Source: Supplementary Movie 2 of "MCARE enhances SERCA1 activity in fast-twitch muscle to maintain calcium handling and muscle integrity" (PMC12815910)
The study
The authors study MCARE (Tmem233), a small transmembrane protein of skeletal muscle whose function was unknown, by expressing it in cultured mouse C2C12 myotubes and by knocking it out in mice.

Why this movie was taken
It belongs to the motion analysis of myotubes under electrical pulse stimulation (EPS). C2C12 myotubes differentiated for 5 days were first paced for 18 h (23 V, 2 ms, 0.5 Hz), and filming was done with EPS continuing under the same conditions, in differentiation medium. MCARE was delivered by adenovirus; the control is probably LacZ adenovirus, as in the companion calcium imaging. Greyscale transmitted-light images with no fluorescent reporter. One field is shown at a time, named by a label at lower left: "Control" first, "MCARE" at the end. These are different fields. No scale bar or clock is visible in the frames supplied, and the real frame rate is not stated.

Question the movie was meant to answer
How do myotubes move during electrical pulses, and does the extent or speed of movement differ between control and MCARE-expressing cultures?

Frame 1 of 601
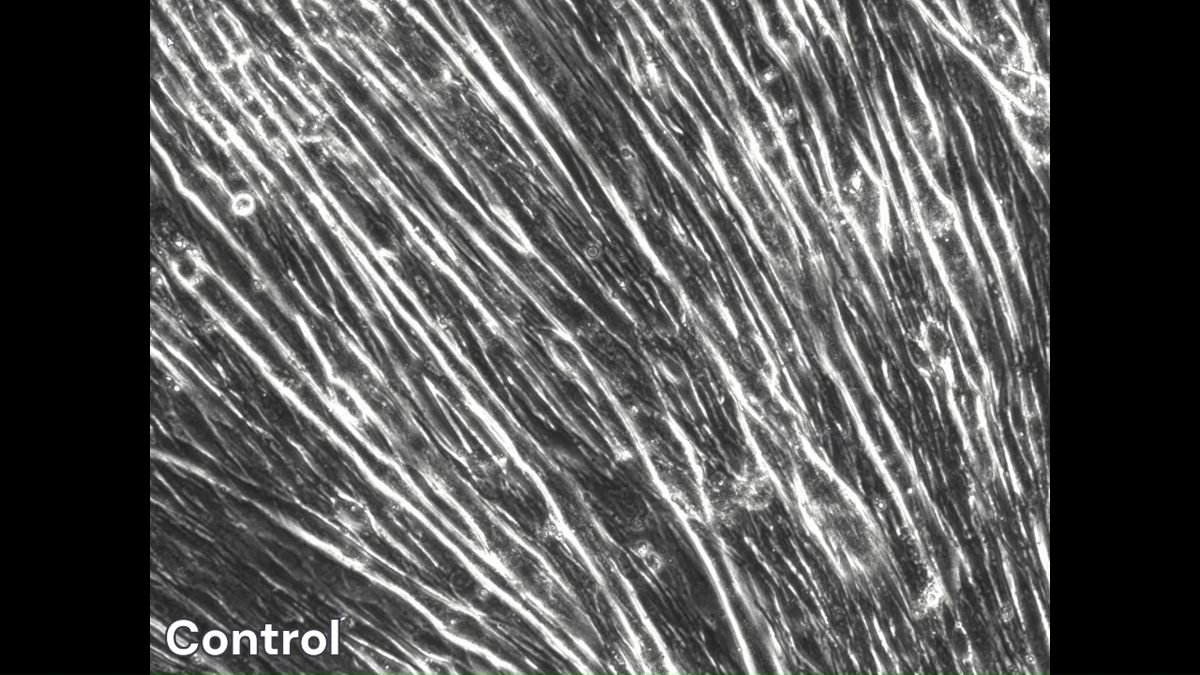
The control culture is a sheet of C2C12 myotubes, multinucleated cells made by the fusion of myoblasts, lying over and between thinner cells that are probably unfused myoblasts or slender myotubes. Long, roughly parallel myotubes span much of the field, some tapering or joining at shallow angles, so each should shorten mainly along its own axis and tug on its neighbours and the substrate. Phase halos, not a reporter, outline their edges; nuclei and sarcomeres are not resolved here. A few rounded, refractile bodies and granular patches are probably dead or detaching cells, common in paced cultures.

In skeletal muscle generally, a pulse depolarizes the membrane, the voltage sensor Cav1.1 opens RyR1, and calcium leaving the sarcoplasmic reticulum binds troponin, letting myosin pull on actin; SERCA then pumps the calcium back and the cell relaxes. At 0.5 Hz the myotubes have two seconds to complete each cycle, and 18 h of pacing is known to promote sarcomere assembly in C2C12 cells. The experiment asks whether added MCARE changes how far or how fast they move, a readout that combines calcium handling, sarcomere maturity and adhesion.

The myotubes here are well aligned, elongated and mostly intact, but one still frame cannot show whether they are contracting or at rest.

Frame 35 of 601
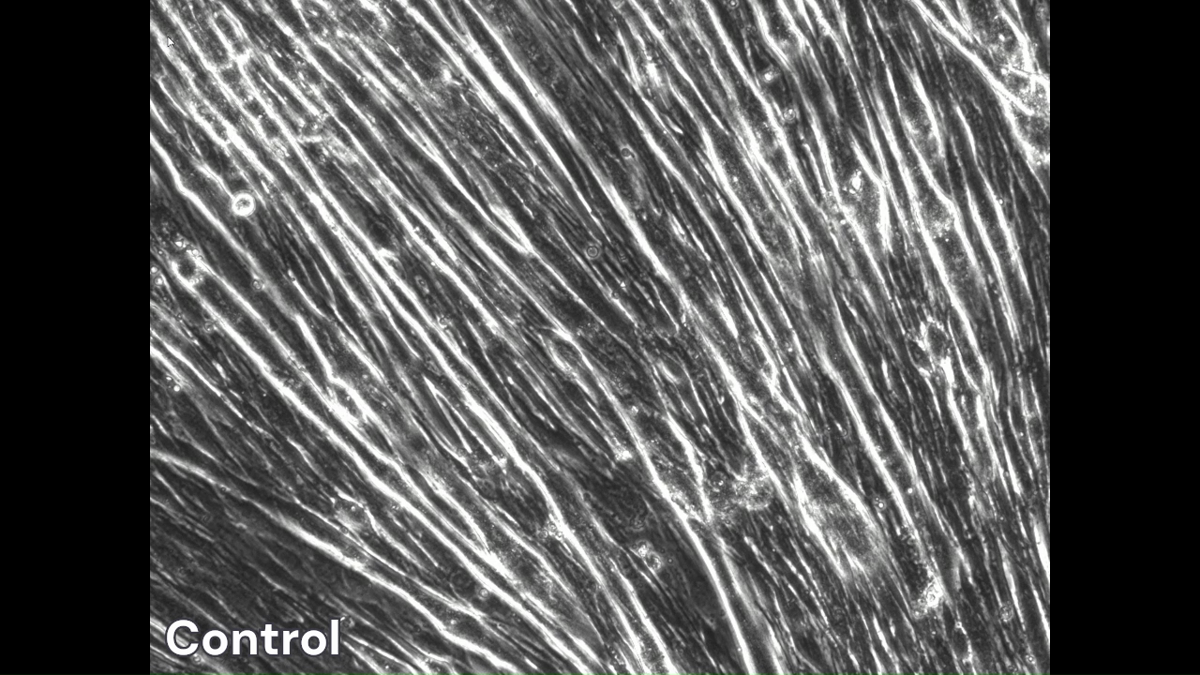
The control myotubes make no shortening that I can distinguish over this interval. Their edges, their shallow-angle junctions and the granular debris attached among them keep their positions, and no group of cells is drawn along its axis and released. The simplest reading is that the sheet is at rest, with myotubes held at their resting length by adhesion to the dish and to each other.

This does not show that the cells fail to respond to pacing. The real frame rate is unknown, so the interval may fall within the two-second gap between pulses, when calcium in a paced myotube would normally be back in the sarcoplasmic reticulum and cross-bridges detached. A twitch too brief or too small to see here is also possible, as is weak coupling or immature sarcomeres in these particular cells. The stable outlines do argue against sustained contracture or detachment, giving a steady baseline for judging any later twitch.

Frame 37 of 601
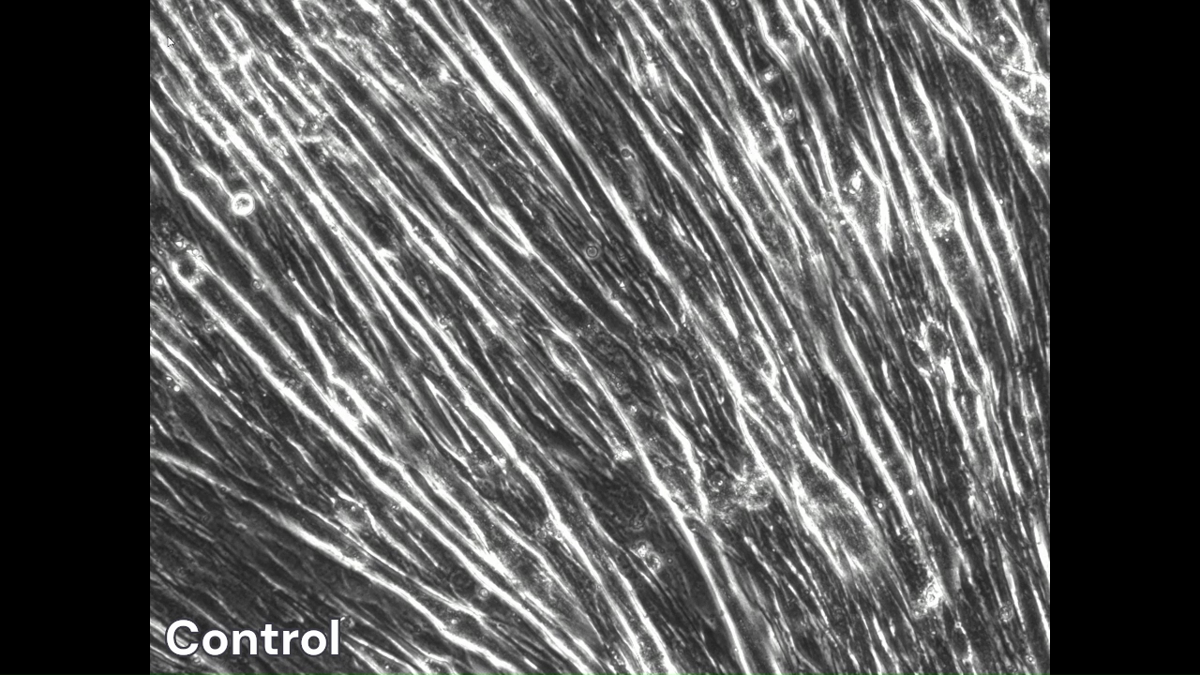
The control myotubes begin a twitch. A thick myotube in the central-lower part of the sheet, and the junction where a branch meets it below the granular patch, leave their resting position within two frames. They move obliquely, part of the way along the cell's length and part sideways. Myotubes elsewhere in the sheet start at the same moment by smaller amounts, so this is a response of much of the culture. The granular patch and the small bodies between the cells stay fixed, which rules out drift of the whole dish.

An abrupt start shared by separate myotubes fits a stimulus reaching them together, as a field pulse would: depolarization, calcium release and cross-bridge pulling. The uneven size probably reflects differences in sarcomere maturity and anchorage, and some cells may only be towed by a contracting neighbour. The sideways part could come from a bent cell straightening under tension. The earlier stillness was therefore rest between contractions, not failure to respond. Only a regular repeat would confirm that the pacing drives it.

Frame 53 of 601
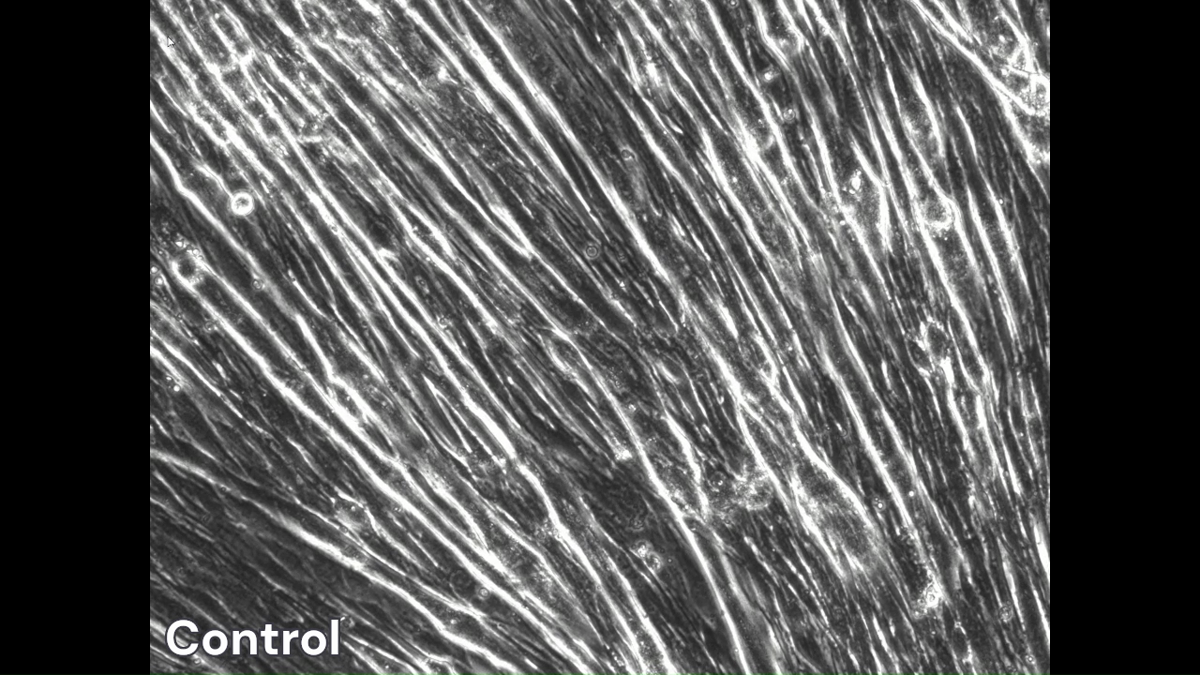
The control myotubes complete their pull, hold it briefly and begin to let go. The displacement more than doubles after frame 37 and is greatest around frames 41–45, when the junction below the granular patch has travelled about 1% of the field's width. Many other myotubes across the sheet are pulled by smaller amounts, mostly along their own length. By frame 53 the cells have given back roughly 40% of the movement and are still clearly shortened.

A rise over about six to eight frames, a short plateau and a slower fall is the shape expected of a twitch: cross-bridges attach while calcium is high, then detach as it falls. Calcium removal by SERCA and elastic recoil from stretched adhesions and neighbours probably share the relaxation, and outlines cannot separate them.

Beside a bend in one myotube in the sheet's upper-right part, a granular rounded patch brightens as the cells pull. It probably thickens or is squeezed into another focal level by the shortening, so it reports the contraction and not cell death.

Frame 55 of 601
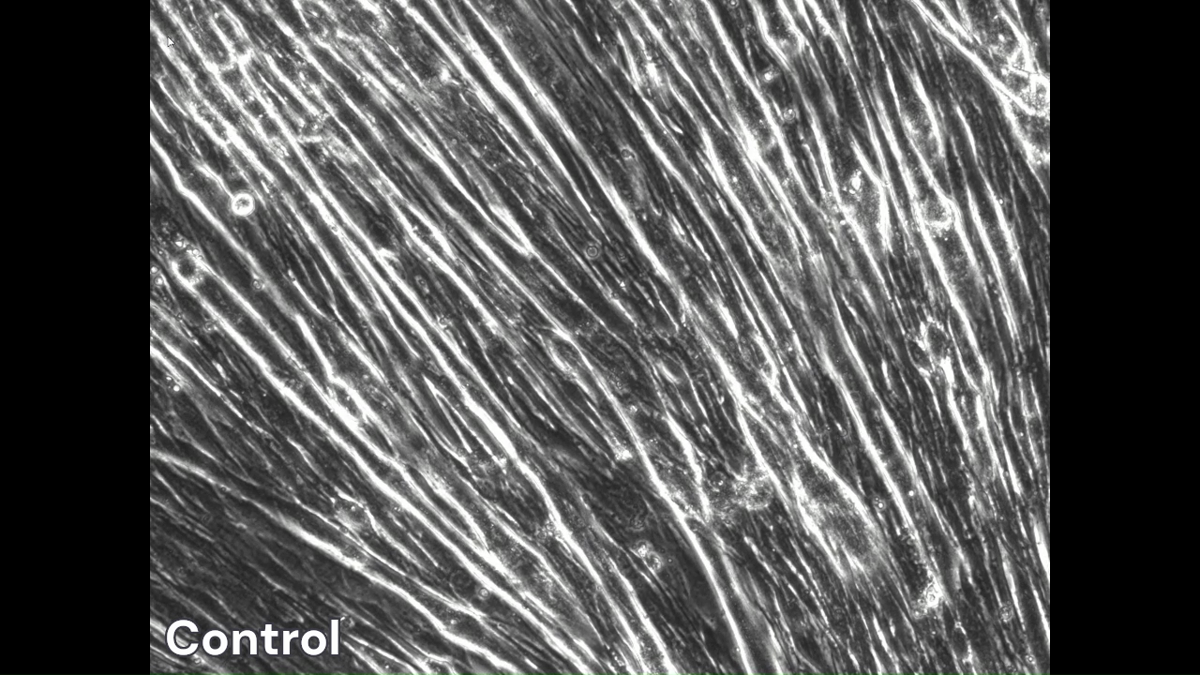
The control myotubes continue to relax. Within two frames the junction below the granular patch and the thick central-lower myotube move back toward rest, and the remaining displacement across the sheet falls from about 60% to about 30% of its peak. The long left-hand neighbour loses its bend as the pull on it eases. The same cells move in the reverse direction of their onset, so this is the release of the twitch already under way and not a new pull. Small bodies among the cells stay put. The step may look sharper than it was, because the file shows some images twice.

The release takes longer than the pull did, which is usual for muscle: calcium release is fast, whereas calcium has to be pumped back before troponin blocks myosin binding again and cross-bridges let go. Recoil of stretched neighbours and adhesions probably helps to restore length. One contraction and its release cannot yet show whether the movement follows the 0.5 Hz pulses.

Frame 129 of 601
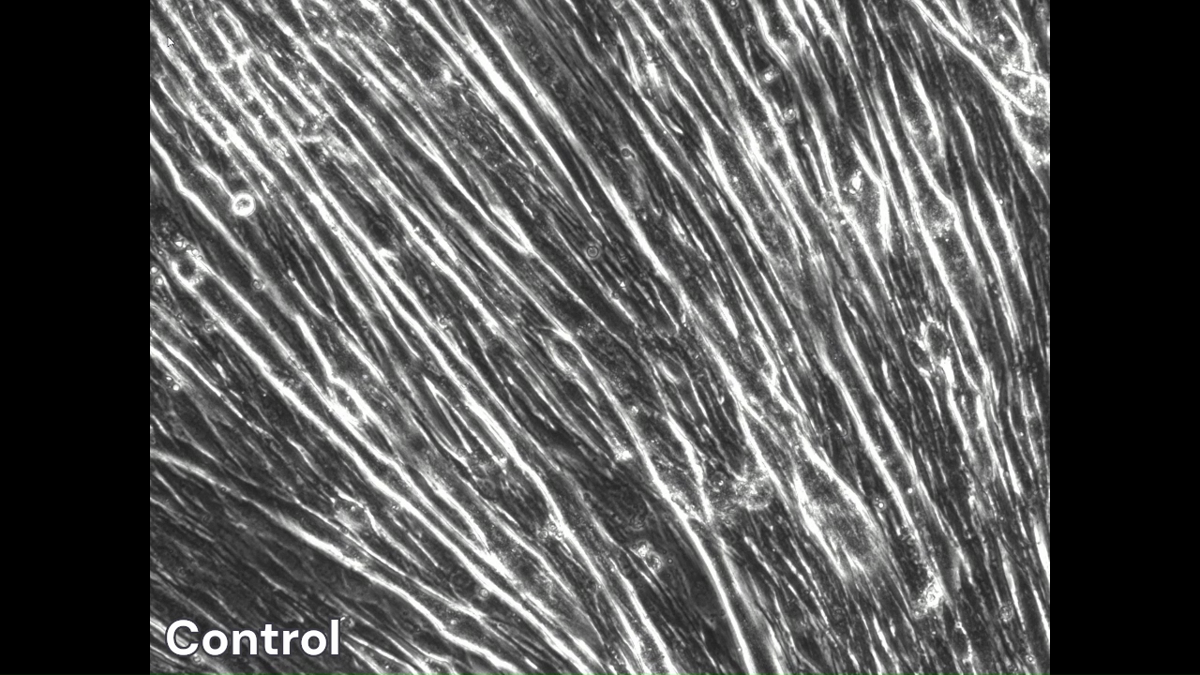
The control myotubes finish relaxing and then rest. The displacement left at frame 55 fades to about a tenth of its peak by frame 63 and is almost gone by frame 80. From then to frame 129 no pull occurs anywhere in the sheet, and the junction below the granular patch is back at its starting place. Full return to resting length before any further contraction means that calcium is probably cleared and cross-bridges detached for most of the cycle, with no contracture building up.

The granular rounded patch beside a bent myotube in the upper-right part follows more slowly. It brightened during the twitch and now dulls back to its resting look, over roughly 40 frames. Because the patch was equally dull before the twitch, this is recovery of shape or focus after shortening, not a dying cell losing its membrane. The slow recovery may reflect a soft, loosely anchored part of the cell settling back, though a cause cannot be read from outlines.

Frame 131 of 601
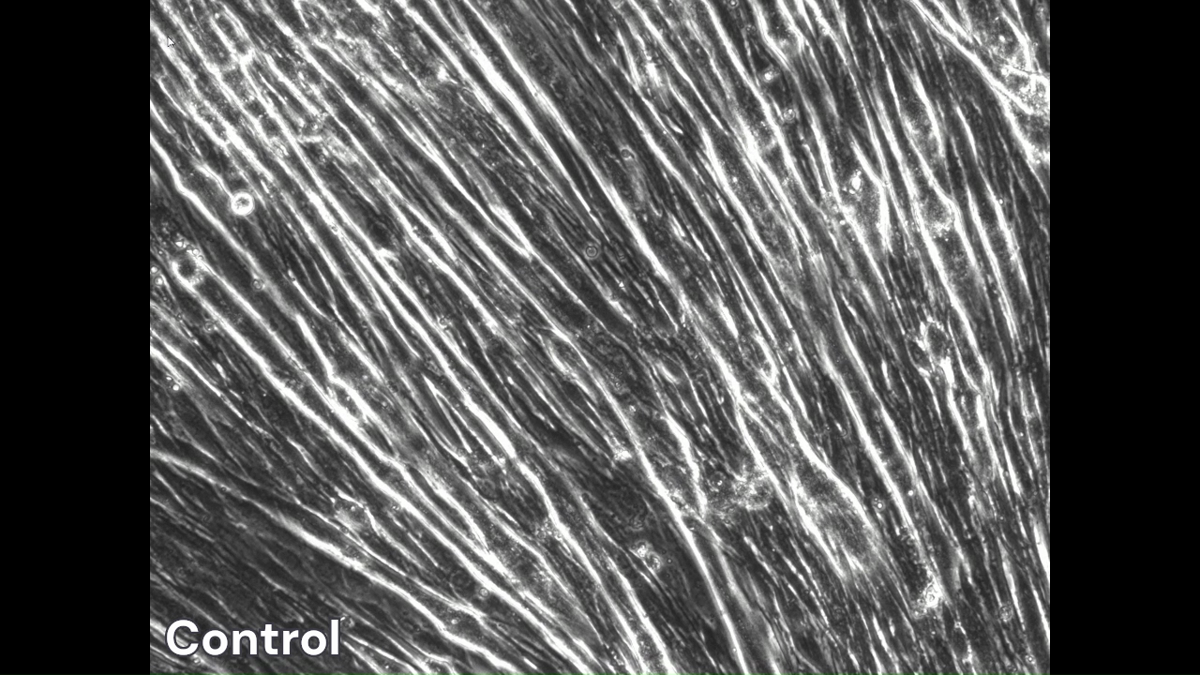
The control myotubes start a second twitch. Within two frames the junction below the granular patch and the thick central-lower myotube swing the same way as in the first twitch, and already reach about 70% of the displacement seen then. Myotubes across much of the sheet start together again, while the granular patch stays in place.

This onset comes about 94 frames after the first, and the cells were at rest for most of the time between. If each twitch answers one 0.5 Hz pulse, 94 frames equal two seconds, or about 47 frames per second of real time. A single interval cannot prove that, but a synchronous restart in separate myotubes fits an external pulse better than independent spontaneous beating. The same cells again move most, along nearly the same path, so whatever makes them strong or loosely anchored, such as mature sarcomeres or weaker adhesion, is stable between beats. Excitation and calcium release are evidently ready again after a full relaxation.

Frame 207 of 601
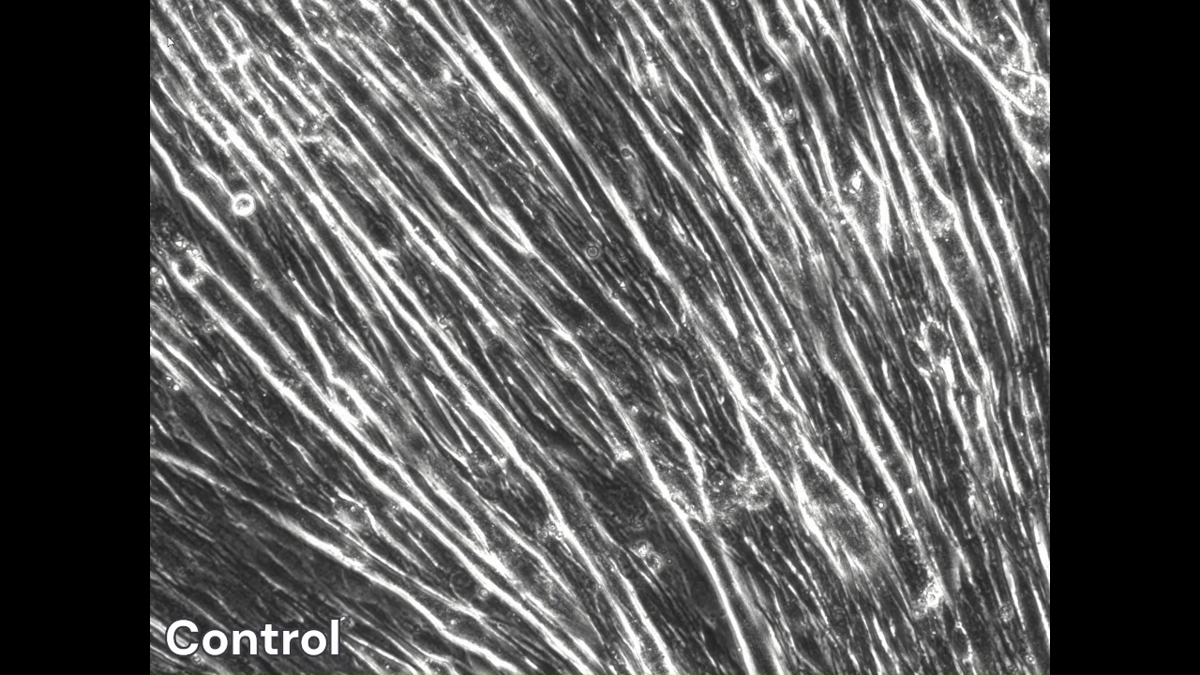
The control myotubes complete the second twitch and return to rest. Their displacement peaks around frame 137, falls to half by about frame 146 and to a tenth by about frame 159. After that the sheet stays at its resting length to frame 207. The junction below the granular patch and the thick myotube return to where they started, so nothing is left as lasting shortening.

The size and course nearly match the first twitch: the same cells reach the same displacement, and both contractions stay above half their peak for about 16 frames. If the 94-frame repeat is the two-second pacing interval, that is about a third of a second. Calcium release, cross-bridge cycling and calcium removal are therefore repeatable from pulse to pulse, with no sign of fatigue over two beats. The rounded patch beside the bent myotube in the upper-right part brightens and dulls again with this twitch, lagging the pull, which ties its change to contraction. No smaller beat appears between, so the cells rest for most of the cycle.

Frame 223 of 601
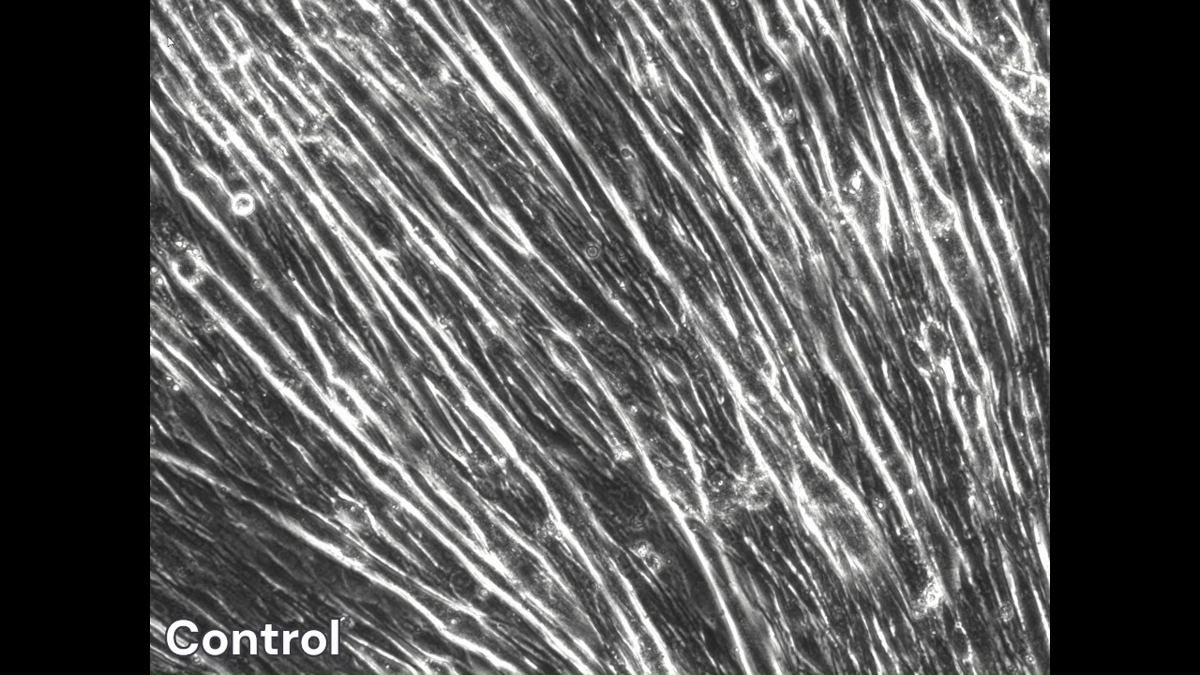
The control myotubes hold their resting positions until about frame 221 and then begin a third twitch. By frame 223 the junction below the granular patch and the thick myotube have moved a third to a half of the distance they covered in the previous twitch, in the same direction. Other myotubes across the sheet start with them, and the small bodies between them stay still.

This onset comes 92–93 frames after the second, close to the 94 frames between the first two. Two nearly equal intervals, with full rest between, make pacing by the pulses the likely cause. Each pulse probably triggers one calcium release, and the cells do not beat on their own in between. If the repeat is the two-second pacing interval, the cells are quiet for more than a second before each pull, ample time for SERCA to refill the sarcoplasmic reticulum.

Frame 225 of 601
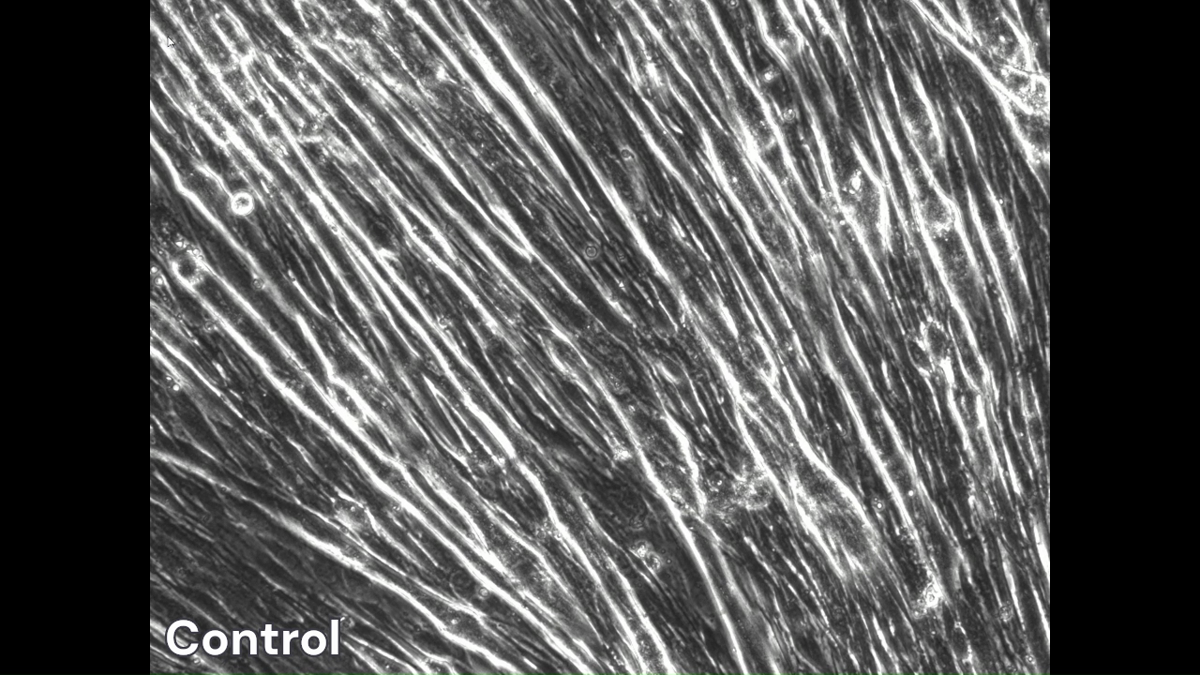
The control myotubes make the main pull of the third twitch. In two frames the junction below the granular patch and the thick central-lower myotube travel from about a third of their movement to near the full displacement of the earlier twitches. Connected myotubes across much of the sheet advance at the same time, the long left-hand neighbour bending with them. The granular patch keeps its place, so the force runs through the myotubes and not through the whole layer.

This is the fastest part of the cycle. Such a steep rise, shared by separate cells, fits calcium being released almost synchronously along each myotube after one pulse, so that many cross-bridges attach at once. Some of the moving cells are probably towed by stronger neighbours. The path and size match the previous two twitches, which gives no sign of fatigue or of strengthening over three beats.

